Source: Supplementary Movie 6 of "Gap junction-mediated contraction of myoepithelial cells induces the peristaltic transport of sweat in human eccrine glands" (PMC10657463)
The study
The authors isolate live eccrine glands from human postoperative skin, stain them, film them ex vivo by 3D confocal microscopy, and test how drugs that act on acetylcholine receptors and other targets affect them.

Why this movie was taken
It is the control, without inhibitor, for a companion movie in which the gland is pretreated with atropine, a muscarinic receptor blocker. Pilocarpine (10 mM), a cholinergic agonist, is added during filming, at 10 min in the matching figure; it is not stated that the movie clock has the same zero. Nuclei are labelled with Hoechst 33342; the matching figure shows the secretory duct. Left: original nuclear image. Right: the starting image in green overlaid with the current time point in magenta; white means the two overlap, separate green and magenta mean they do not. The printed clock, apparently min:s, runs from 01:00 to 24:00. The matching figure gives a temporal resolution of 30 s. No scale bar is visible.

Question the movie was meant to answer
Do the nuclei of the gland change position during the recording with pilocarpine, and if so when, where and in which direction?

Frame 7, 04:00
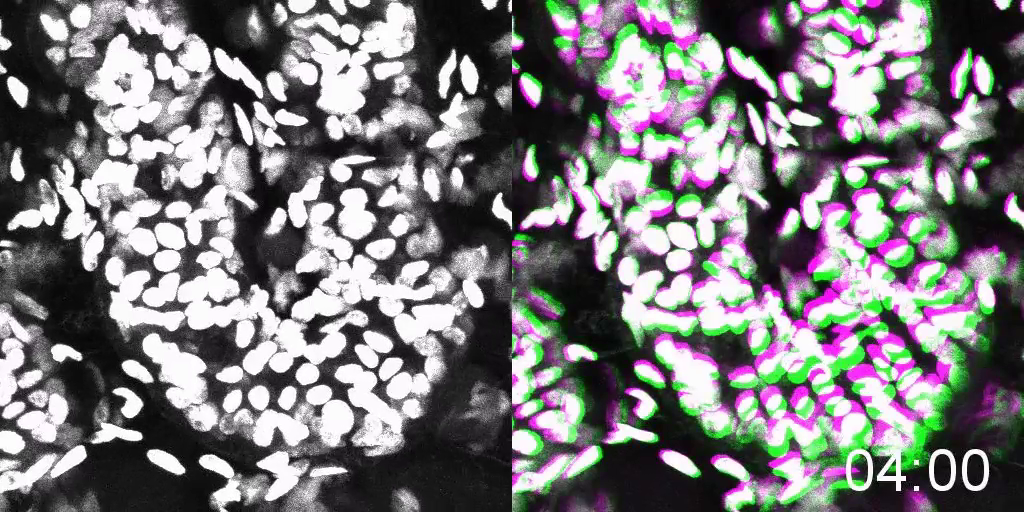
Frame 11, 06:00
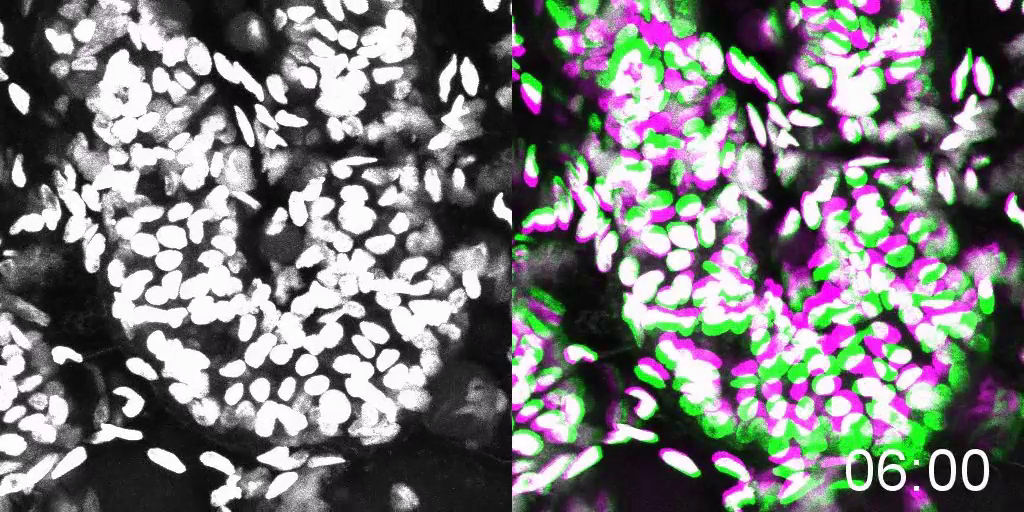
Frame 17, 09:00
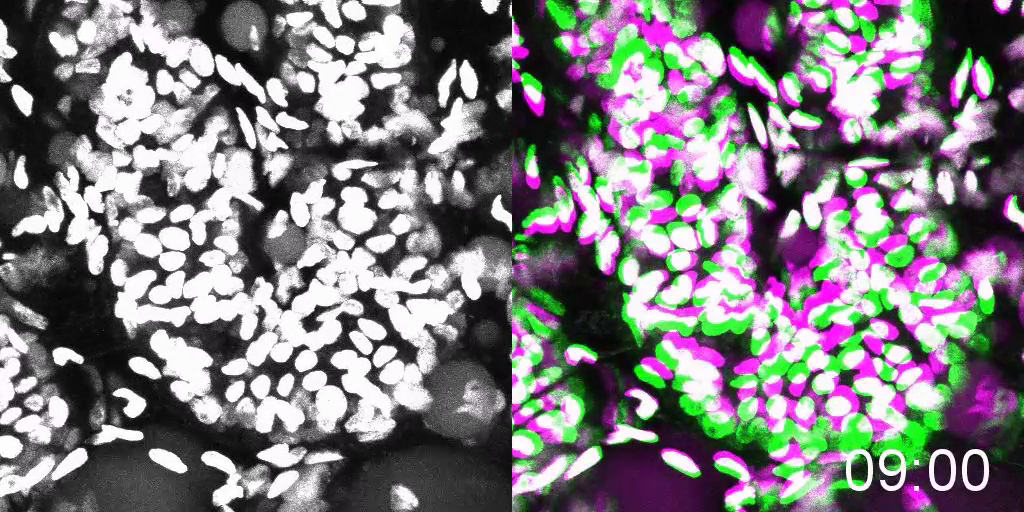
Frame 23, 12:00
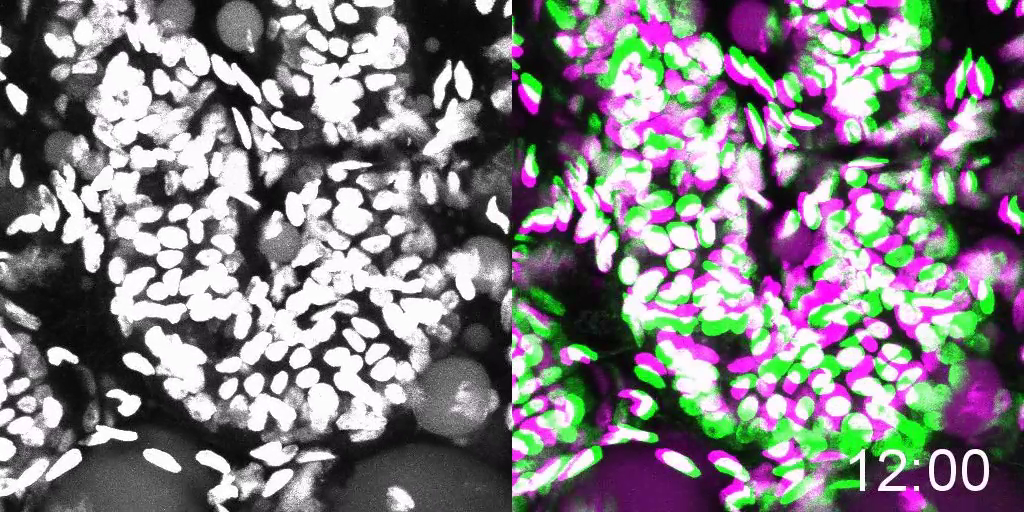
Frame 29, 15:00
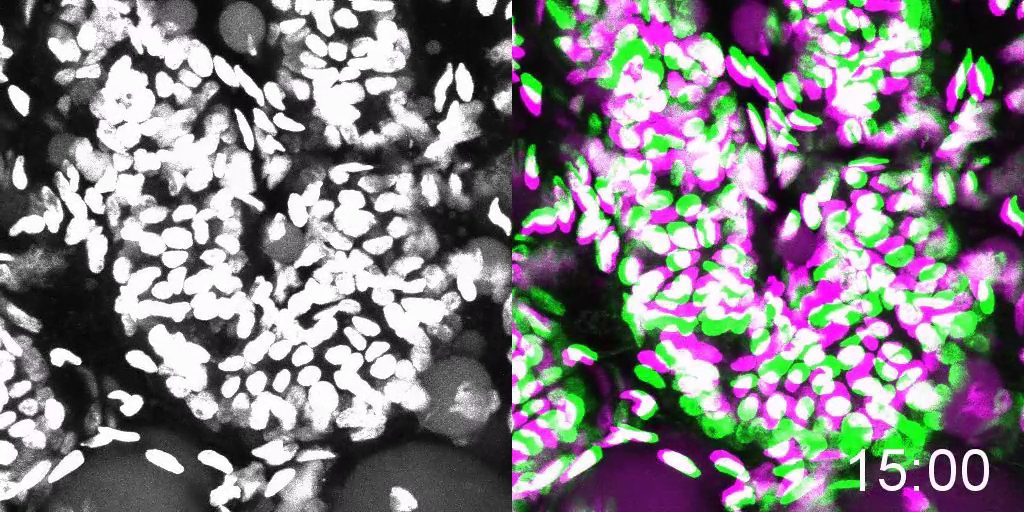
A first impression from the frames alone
Two-speed convergence of the gland with no relaxation, whose fast phase would precede the drug on the figure's clock. Epithelial nuclei of the bend move toward its concavity while far-limb nuclei move toward the bend. This is fast from about 02:00 to 08:00, stalls briefly, then continues several times more slowly to 24:00 without recoil. Known pharmacology predicts that a muscarinic agonist makes myoepithelial cells contract. If the clock shares the figure's zero, however, the largest movement comes before the agonist, so it would be spontaneous tone, a response to mounting or imaging, or settling. If the zero differs, the record would show a rapid contraction followed by a long tonic or mechanically locked phase. Either reading matters for how the atropine comparison is interpreted.

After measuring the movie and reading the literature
Sweat gland tightens fast, then slowly, without relaxing
In one live human sweat gland filmed with pilocarpine, cell nuclei draw together quickly for about seven minutes and then about 3.6 times more slowly without springing back; the paper already reports this contraction, and whether it began before the drug was added cannot be settled because the movie and figure clocks differ.

What is missing comes first. This movie cannot show what causes the movement or exactly when the drug arrived: no raw times, washout, vehicle-only version of this gland or 3D data are available. In the one other pilocarpine movie I could measure, a small actin-stained field, tissue shrank about 4 % and recovered. The two-speed pattern therefore rests on one gland.

In that gland it is clear. By 04:00, 45 of 45 nuclei in the bend had moved toward its concavity and 18 of 18 at the top of the left limb had moved toward the bend; the right limb followed later, 15 of 15 by 08:00. Of well-separated pairs of nuclei in the bend, 3247 of 3421 came closer by 08:00, and 3092 of 3311 came closer again from 09:00 to 24:00. None of 45 bend nuclei moved back. The fast phase is 3.6 times quicker than the slow one (95 % range over nuclei 3.2-4.1), and area falls 23 % in all. Tracking forward and back returned 205 of 206 points. A sideways sway shared with stroma is drift.

Three of three comparison movies (atropine, nicotine, no pilocarpine) changed by 2 % or less, and imposed shrinkage was recovered on the atropine and nicotine images. Muscarinic contraction is the best explanation, by inference; these are different glands. Changing image depth, suggested by brightening adipocytes, may contribute.

The first reader worried about the clock. By eye, the figure's 15'00" panel matches movie time 09:00-10:00 and its 30'00" panel about 24:00. The zeros differ, so the claim that the whole fast phase precedes the drug is not supported. Yet nominal addition would fall near 04:00-05:00, when 40-57 % of the shrinkage reached at 08:00 is already done. I think loose timing is likelier. Against that, control curves in Figs 6k, 8c and 8k also rise before the drug, and Fig. 3d shows some early displacement. Cumulative distance adds jitter, so these do not decide it.

The source paper already plots the fast-then-slow course (Fig. 5b, n=5). What remains is small: this gland does not relax by 24:00, whereas concertina-like segments in Fig. 6c do, and the movie has no clear resting baseline. Tonic contraction, mechanical locking and fluid loss are all untested for the slow phase. The atropine contrast itself is not undermined by this.

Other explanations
1) Real pre-drug tone, handling or imaging response (about 30 %). For: the apparent 2-4 min lead; other published controls already move before the drug (Fig. 6k about 4 um; Fig. 8c and 8k about 4-5 um by 10 min; Fig. 3d shows colour separation between -10'00" and 0'00"). Against: those plots are cumulative and add up jitter; Fig. 5b control, the matching group, is only about 1.2 um at 10 min; Movie 1 without pilocarpine changes 1.6 %; text calls spontaneous motion rare.
2) Tilt, z-settling or focus change as main cause (about 8 %). For: adipocyte brightening, projected image. Against: limbs converge from opposite sides while mid-limb barely moves. Not excluded as a contribution; needs 3D data.
3) Stage drift or slip (<5 %): explains the shared sway, not strain.
4) Duplicated frames or clock creating two speeds (<5 %): duplication is even.
5) Slow phase as consolidation or fluid loss rather than tonic contraction: untested.

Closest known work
PMC10657463 (source; opened): same gland, same convergence, and the two-speed mean curve. Left over: the strain numbers, absence of recoil in this gland against Fig. 6c, and the clock offset. Sato's strain-gauge work and Sato and Sato 1981 on muscarinic, not nicotinic, contraction are known only through this paper. PMC8458779 (opened by keyword passages): muscarinic calcium in cultured rat lacrimal myoepithelial cells; carbachol gave no calcium response in its pilot runs, unlike earlier studies; no sweat gland or tissue strain. PMC8626846 and PMC6028591 (search openings only): oxytocin-driven lacrimal contraction. PMC5479532 (search opening only): fixed 3D sweat-gland anatomy.

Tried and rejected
Shared zero: rejected, the 15'00" panel does not match clock 15:00. Offset of +9 to +10 min (zero at drug addition): not favoured, adipocytes at 05:00-06:00 are too dark. 19:00 as match for 30'00": less good than 24:00, by eye only. Sideways oscillation as rhythmic contraction: rejected, shared by stroma. Nicotine null as a missed case: tested on the nicotine file itself and rejected (0.850 for true 0.85). Repeat in Movie 2: looked for and not found. Bad tracks creating the strain: dropping those with round-trip error of 4 px or more leaves the area curve unchanged. The figure could only be viewed, not measured.

